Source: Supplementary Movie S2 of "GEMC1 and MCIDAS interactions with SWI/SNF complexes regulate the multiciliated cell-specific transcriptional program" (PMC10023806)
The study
The authors compare GEMC1 and MCIDAS, two Geminin-family proteins that switch on the gene programme of multiciliated cells, and the protein complexes they work with. Part of the work uses the human glioblastoma line DBTRG-05MG carrying a doxycycline-inducible FLAG-tagged GEMC1 or MCIDAS transgene. Cells are serum-starved, induced with doxycycline together with the NOTCH inhibitor DAPT, then given the BMP inhibitor noggin from day 3.

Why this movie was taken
It is live imaging of these induced cultures, made to look at the behaviour of living cells rather than fixed, stained ones. Single greyscale transmitted-light panel with no fluorescent marker visible; one cell is near the centre of the field. 100 frames, 662 by 504 pixels. The file has no descriptive caption: which transgene this cell carries, the day of induction, the frame interval and the scale are not stated.

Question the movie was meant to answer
What movement, if any, is seen at the surface of the induced cell, and what is its character (direction, rhythm, coordination)?

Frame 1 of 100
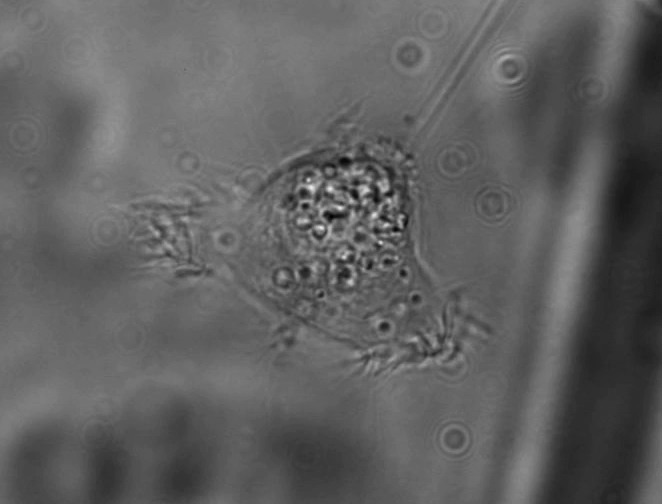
This is a human glioblastoma cell being pushed toward a multiciliated fate. In native multiciliated cells, GEMC1 and MCIDAS work with E2F4/5 and DP1 to switch on genes for centriole amplification and motile axonemes. The new centrioles dock at the apical membrane as basal bodies and each grows a cilium, which dynein arms bend by sliding microtubule doublets at ATP's expense. Serum starvation favours cell-cycle exit, while DAPT and noggin lift NOTCH and BMP signals that can oppose this fate.

The cell here is spread and angular rather than columnar, with a thin process running away from its upper edge. Refractile vesicles or droplets crowd its centre, probably lysosomes, vacuoles or lipid in a stressed, starved cell, and they hide the nucleus. Its margin carries clusters of short, hair-like projections, densest at the left-hand extension and the lower corner, with sparser ones along the top. They splay in different directions, so no common orientation is evident, as might be expected without epithelial neighbours to set planar polarity.

Their form suits cilia, but filopodia or retraction fibres at a spread cell's corners could look similar without an axonemal marker. A single frame cannot show motility; repeated bending strokes would favour motile cilia, whereas slow extension, retraction or passive jitter would not.

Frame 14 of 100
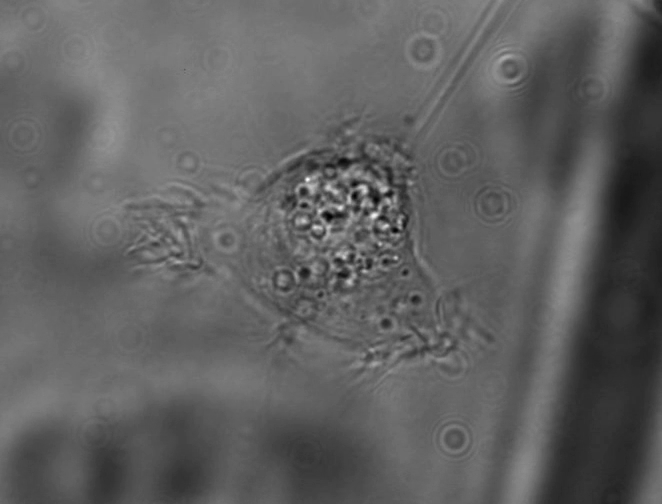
The projections are reorienting while the cell body stays put, so the movement belongs to the projections and is not drift or spreading of the whole cell. At the lower corner, the upright, splayed tuft lies flatter along the margin, leaving a curved projection standing at its outer side. In the left-hand cluster, shafts change angle and cross differently while the cluster stays in place, as expected of flexible shafts anchored at their bases. Projections along the top also shift. The clusters do not turn in one shared direction, so there is no sign of coordination.

These postures change gradually, with no clear stroke and return. That could be slow, dynein-driven bending, but actin-based filopodia or passive swaying remain possible, and without the frame interval no beat frequency can be given. Inside, the crowded vesicles also rearrange, through motor transport or thermal jostling, showing that the cytoplasm is still mobile.

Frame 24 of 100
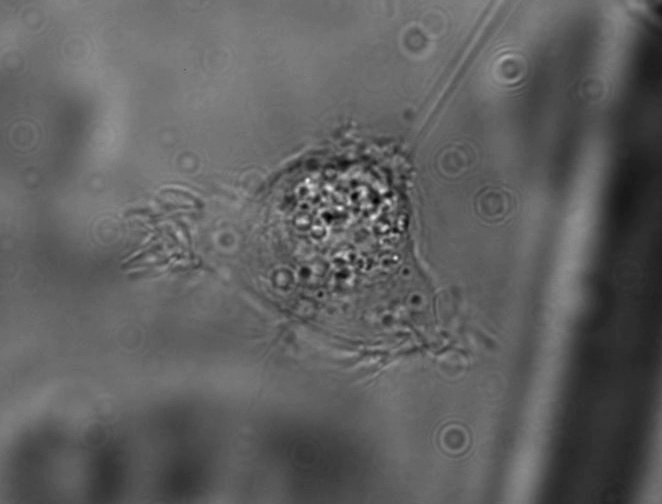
The projections keep changing posture, and the lower shafts of the left-hand cluster now move together. They swing the same way, from straight outward toward the lower side of the extension, at roughly half a degree per frame, and end as a more parallel bundle, while nearly straight shafts above them give way to bowed arcs. At the lower corner, shafts along the margin shift into an inward-sloping fan, yet the curved projection at its outer side stays upright, leaning only slightly toward the cell edge. The top fringe becomes shorter and more compact, through folding or tilting out of focus.

Direction is therefore shared within a group but not between groups, and no stroke has yet returned. Bowing of already-present shafts, without clear growth, fits slow axonemal bending. Two large out-of-focus bodies on opposite sides of the cell drift the same way, past the lower corner's side and away beyond the left-hand extension, so a slow current passes above or below the cell. Passive flexing in it, and actin-driven movement, are not excluded.

The larger vesicles largely keep their places and neighbours, so whole-cell motion does not explain the surface changes.

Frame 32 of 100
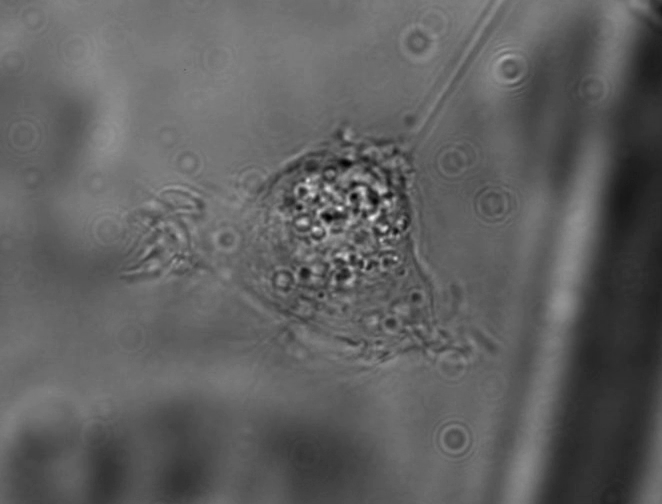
The surface projections are still bending, and the curved one at the outer side of the lower corner, nearly still before, has now joined in. Its crisp inner limb leans steadily toward the cell until it almost lies against the edge, so this shaft bends or tilts inward rather than retracting. A blurred limb beside it, already there as a shadow, stays in place and is left standing alone, probably a separate shaft or a part of the same one outside the focal plane.

Along the lower margin, the splayed fan becomes flatter and less distinct. In the left-hand cluster, the upper arcs persist while the lower shafts curve, overlap more and continue their sweep toward the lower side of the extension. The top tuft condenses into a small knob. Each group thus moves at its own pace and along its own course, but within the left-hand fan and at the corner the direction is steady, with no return. Steady one-way bending is more than random jitter would give; dynein-driven bending, actin-driven movement at the base or slow drag would all fit.

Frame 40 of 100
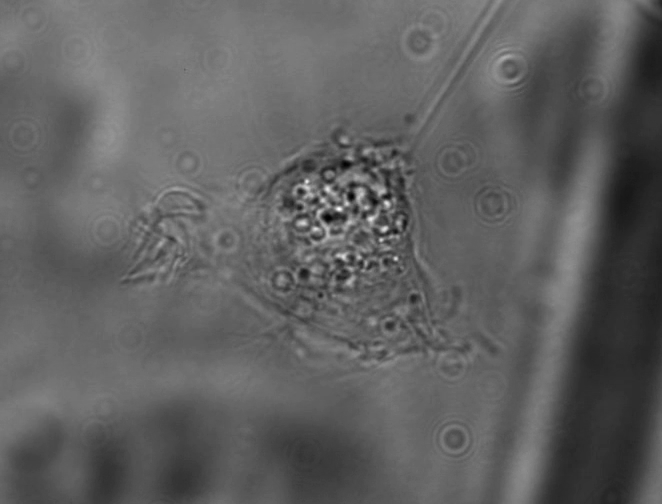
The left-hand projections are still sweeping one way rather than back and forth. The lower shafts straighten into a looser bundle, but they point further toward the lower side of the extension than at any time before, so this is the same stroke continuing and not a return to their earlier parallel posture. The upper shafts open into a rounder arch, so the cluster is fanning apart. Shafts anchored at their bases and driven by dynein could sweep this way; actin-driven pivoting at the base would look similar.

The lower corner moves differently. Shafts beside the cell edge come to lie straighter and steeper, the inner limb of the curved projection among them, whereas its outer part stays a faint, blurred shadow. The groups therefore still lack a common direction. The small knob on top shifts slightly and becomes ring-like; it may be a small bleb or vesicle moving through focus rather than a condensed tuft, as I suggested before.

The larger vesicles keep their arrangement, so the shaft movements are still local to the surface.

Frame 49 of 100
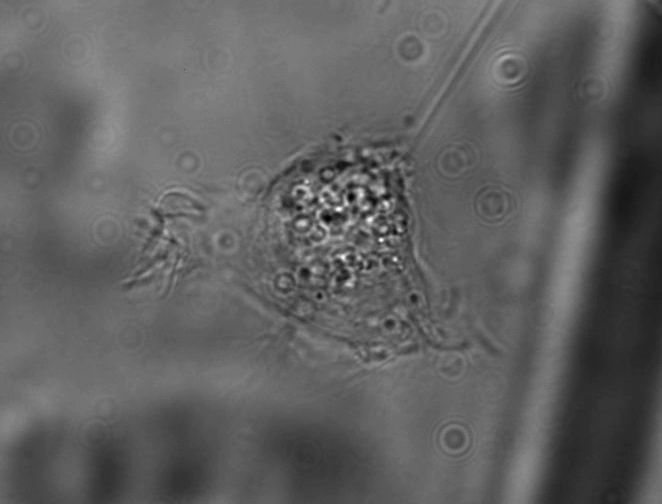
The cell's surface projections are still bending, and the lower left-hand shafts continue their one-way sweep without a return. They become wavier and turn more steeply downward as more of their length comes into view, while the upper arch just above them largely holds its shape. Neighbours a short distance apart thus behave differently, which is easier to explain by forces acting on individual shafts, such as uneven dynein activity, than by one shared fluid current. Local flow and passive flexing remain possible.

At the lower corner, the shafts beside the edge resolve into a smoother, outward-hooked curve, whereas the outer projection remains a faint shadow. The ring-like knob on top becomes a short, dark, rod-like structure, so my bleb or vesicle suggestion is less secure; a shaft tilting through focus could also produce this sequence.

The larger vesicles mostly keep their positions, so the cell body is not driving these changes.

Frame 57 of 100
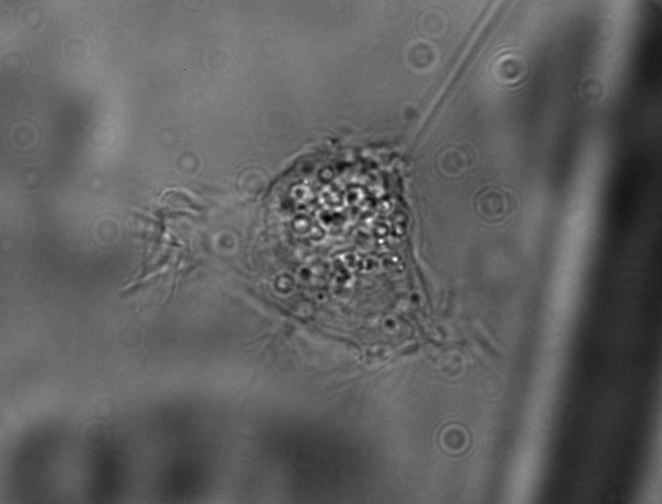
The cell's left-hand cluster now changes most. The upper arch narrows slightly, and blurred shafts appear at its outer side, pointing straight out, and begin to sweep toward the lower side of the extension behind the shafts that went before. The earlier shafts keep turning the same way, so they spread through unequal progress and not by undoing their tangle. Shafts following one another in one direction hint at some local order, though a return stroke is still missing.

At the lower corner the change is smaller: the smooth, outward-hooked shaft gradually loses its clear arc and ends as a knobbly outline near the edge, probably because it folded or tilted out of focus; retraction is less likely but possible. The blurred outer projection thins into slim parallel lines. The short rod on top shrinks to a dot at the margin, consistent with a shaft tilting.

A free particle above the cell jitters with random steps and is not swept rhythmically, so there is no sign of strong cilia-driven flow near it. It moves further from frame to frame than the shafts do, so its jitter says nothing either way about what bends them.

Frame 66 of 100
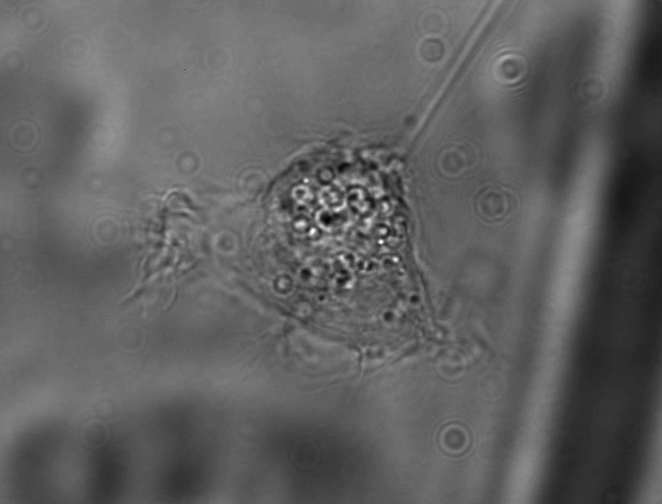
The cell's left-hand cluster draws together while its shafts keep sweeping the same way. The upper arch becomes narrower and more peaked. Below it, the shafts that set off last swing by about two degrees per frame and catch up with the slower ones ahead, so the group gathers into a steeper, overlapping bundle. This gathering is therefore not a return to the earlier tangle. Faster and slower neighbours moving one way would fit shafts that are driven individually but oriented alike, and dynein is a plausible motor; actin-driven pivoting remains possible.

Along the lower margin, a short shaft comes into view pointing away from the cell, most likely by tilting into focus, though growth cannot be ruled out. The dot on top fades while faint, wavy shafts lie low along that margin, which favours a tilting shaft over a bleb or vesicle without proving it.

The free particle above the cell continues its random walk, showing no rhythm that would betray beating-driven flow. An out-of-focus body that had been drifting toward the lower corner slows almost to a halt beside it. Most larger vesicles hold their places, with only local jostling.

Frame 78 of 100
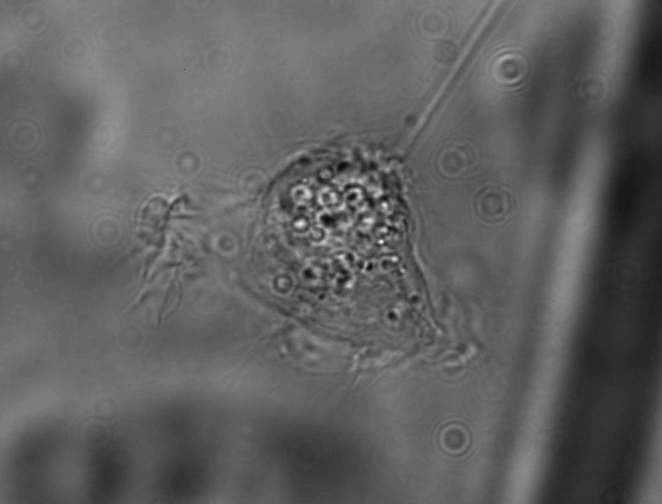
The cell's left-hand cluster opens because a second shaft comes into view, not because the first relaxes. A faint loop sharpens at the outer side of the narrow arch, while the arch itself tightens into the sharply bent shaft beside it. Below, the sweeping shafts continue toward the lower side of the extension and separate into a downward-pointing fan. The upper shafts now lean the opposite way, so the cluster fans apart from its middle. All this happens gradually, with no fast power stroke and no return of the lower shafts.

Along the lower margin, the short shaft lengthens, leans back toward the left-hand side and is joined by several slanted neighbours, tilting into focus or growing. The margin shafts had lain flat this way before, so they come nearest to a back-and-forth movement. A bright hook appears at the lower corner; whether it is the earlier hooked shaft cannot be traced.

Some vesicles jostle or shift focus, but most keep their places. The free particle wanders up to the long process and blurs, giving no sign of oscillating flow.

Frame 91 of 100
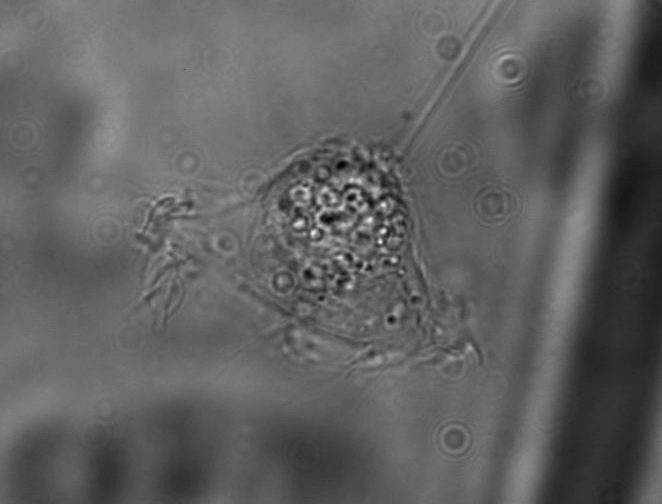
The cell's left-hand and lower-corner projections change about equally, and the long one-way sweep on the left now slows. Its last shafts reach the downward-pointing bundle and join it, so the fan narrows because latecomers arrive, not because it swings back. Above, the rounded loop flattens into a sharply angled hook. A stroke that slows as shafts crowd to one side could mean they approach the end of their range; the return, if there is one, has not begun.

At the lower corner, the compact, hooked outline opens gradually into longer shafts that lie along the margin and point outward, while faint, wavy shafts above them on the outer side move in toward the cell. They may include the projection that faded earlier, but identity cannot be traced. No rapid power stroke or regular interval is evident.

Vesicles on the cell's right shift locally, but most keep their neighbours. The free particle beside the long process wanders and partly returns, as Brownian motion would make it do, so no steady current acts at its position.

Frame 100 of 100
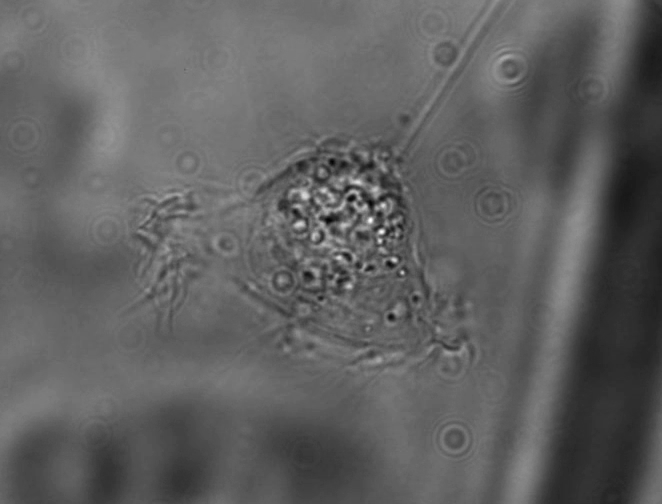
The cell's left-hand cluster ends the movie with its lower shafts still crowded toward the lower side of the extension, almost unchanged, while the angled hook above keeps its sharp tip and gains a faint second arc outside it. The lower corner now changes most: a shaft lying along the margin sharpens into a wavy curve with an upturned outer end, and small arcs rise along the top.

Overall, the left-hand fan and the corner each moved mainly one way, in different directions and at different times, with neighbours following one another on the left. I saw no repeating beat. I called the movement slow, but without the frame interval it is only gradual from frame to frame.

The shafts travel further in sum than the larger vesicles, yet the free particle jitters further than either, so distance alone does not prove active bending. Their steady direction, unlike its random steps, is the better evidence of a driving force. Axonemes, at an estimated 500 pN µm² or more (PMC9592896), are too stiff for thermal bending this strong, so if these are cilia, dynein is the likeliest driver. Missing epithelial polarity or incomplete maturation could explain the disorder between groups, and actin protrusions remain possible without an axonemal marker.

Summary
In native multiciliated cells, GEMC1 or MCIDAS works with E2F4/5 and DP1 to switch on genes for centriole amplification and motile cilia, whose dynein arms slide microtubule doublets to bend the shaft. This induced glioblastoma cell carries clusters of hair-like projections that probably are such cilia, though no marker proves it. At frame 1 they splay from the left-hand extension, the lower corner and, more sparsely, the top. In the left-hand cluster, the lower shafts turn from straight outward toward the lower side of the extension, most strongly between frames 14 and 66; a second set follows them from about frame 47, and the sweep slows after 78. The upper shafts bow into an arch by 32, and a second loop appears outside it by 78. At the lower corner a curved shaft leans onto the cell edge by about 38, a smooth hook forms by 49 and is lost by 57, and a wavy curve appears at 100. The cell body holds its shape while vesicles jostle locally, so the movement belongs to the projections.

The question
The movie answers this partly. The projections bend, pivot and tilt through focus. Direction is shared within a group: the lower left-hand shafts sweep one way, one after another, the latest by about two degrees per frame from about frame 47 to 90, and the corner shafts mainly move in toward the cell. Between groups, direction and timing differ. Only the lower-margin shafts seem to reverse, flattening by 32, pointing away by 66 and leaning back by 78. No regular rhythm appears within the 100 frames, and the main left-hand sweep shows no return, so a period longer than the movie cannot be excluded. Each shaft can be followed smoothly from frame to frame, so a fast beat hidden by sparse sampling is unlikely for these shafts. Frequency and true speed remain unknown because the frame interval is missing. Active, dynein-driven motility is likely, but the movie alone cannot identify the shafts as cilia.

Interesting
First, the projections gather mainly at the cell's extension, corner and margins. Basal bodies may dock preferentially there, or shafts over the cell body may simply be hidden by vesicles. The pattern is fairly clear, its cause uncertain. Staining for acetylated tubulin and centrin, with three-dimensional imaging, would test it.

Second, the left-hand shafts sweep steadily while a free particle near the cell only makes a random walk. Out-of-focus bodies on both sides of the cell do drift the same way until about frame 60, so a slow current passes above or below it. That current runs outward past the extension, yet the shafts turn away from that line, so drag is a poor explanation for them, though not excluded. Local order without order between groups may come from missing polarity or incomplete dynein assembly. I am confident of the one-way sweep, not of its cause. Longer imaging with known frame interval and tracer beads, staining for DNAH5 and basal-foot orientation, and dynein inhibition would help; actin inhibition would test the filopodia alternative.

Third, refractile vesicles or droplets crowd the cytoplasm throughout. They could reflect starvation, autophagy or lipid storage, or a change accompanying induction. Their presence is clear, their identity unknown. LysoTracker and lipid dyes, compared with uninduced starved cells, would separate these.

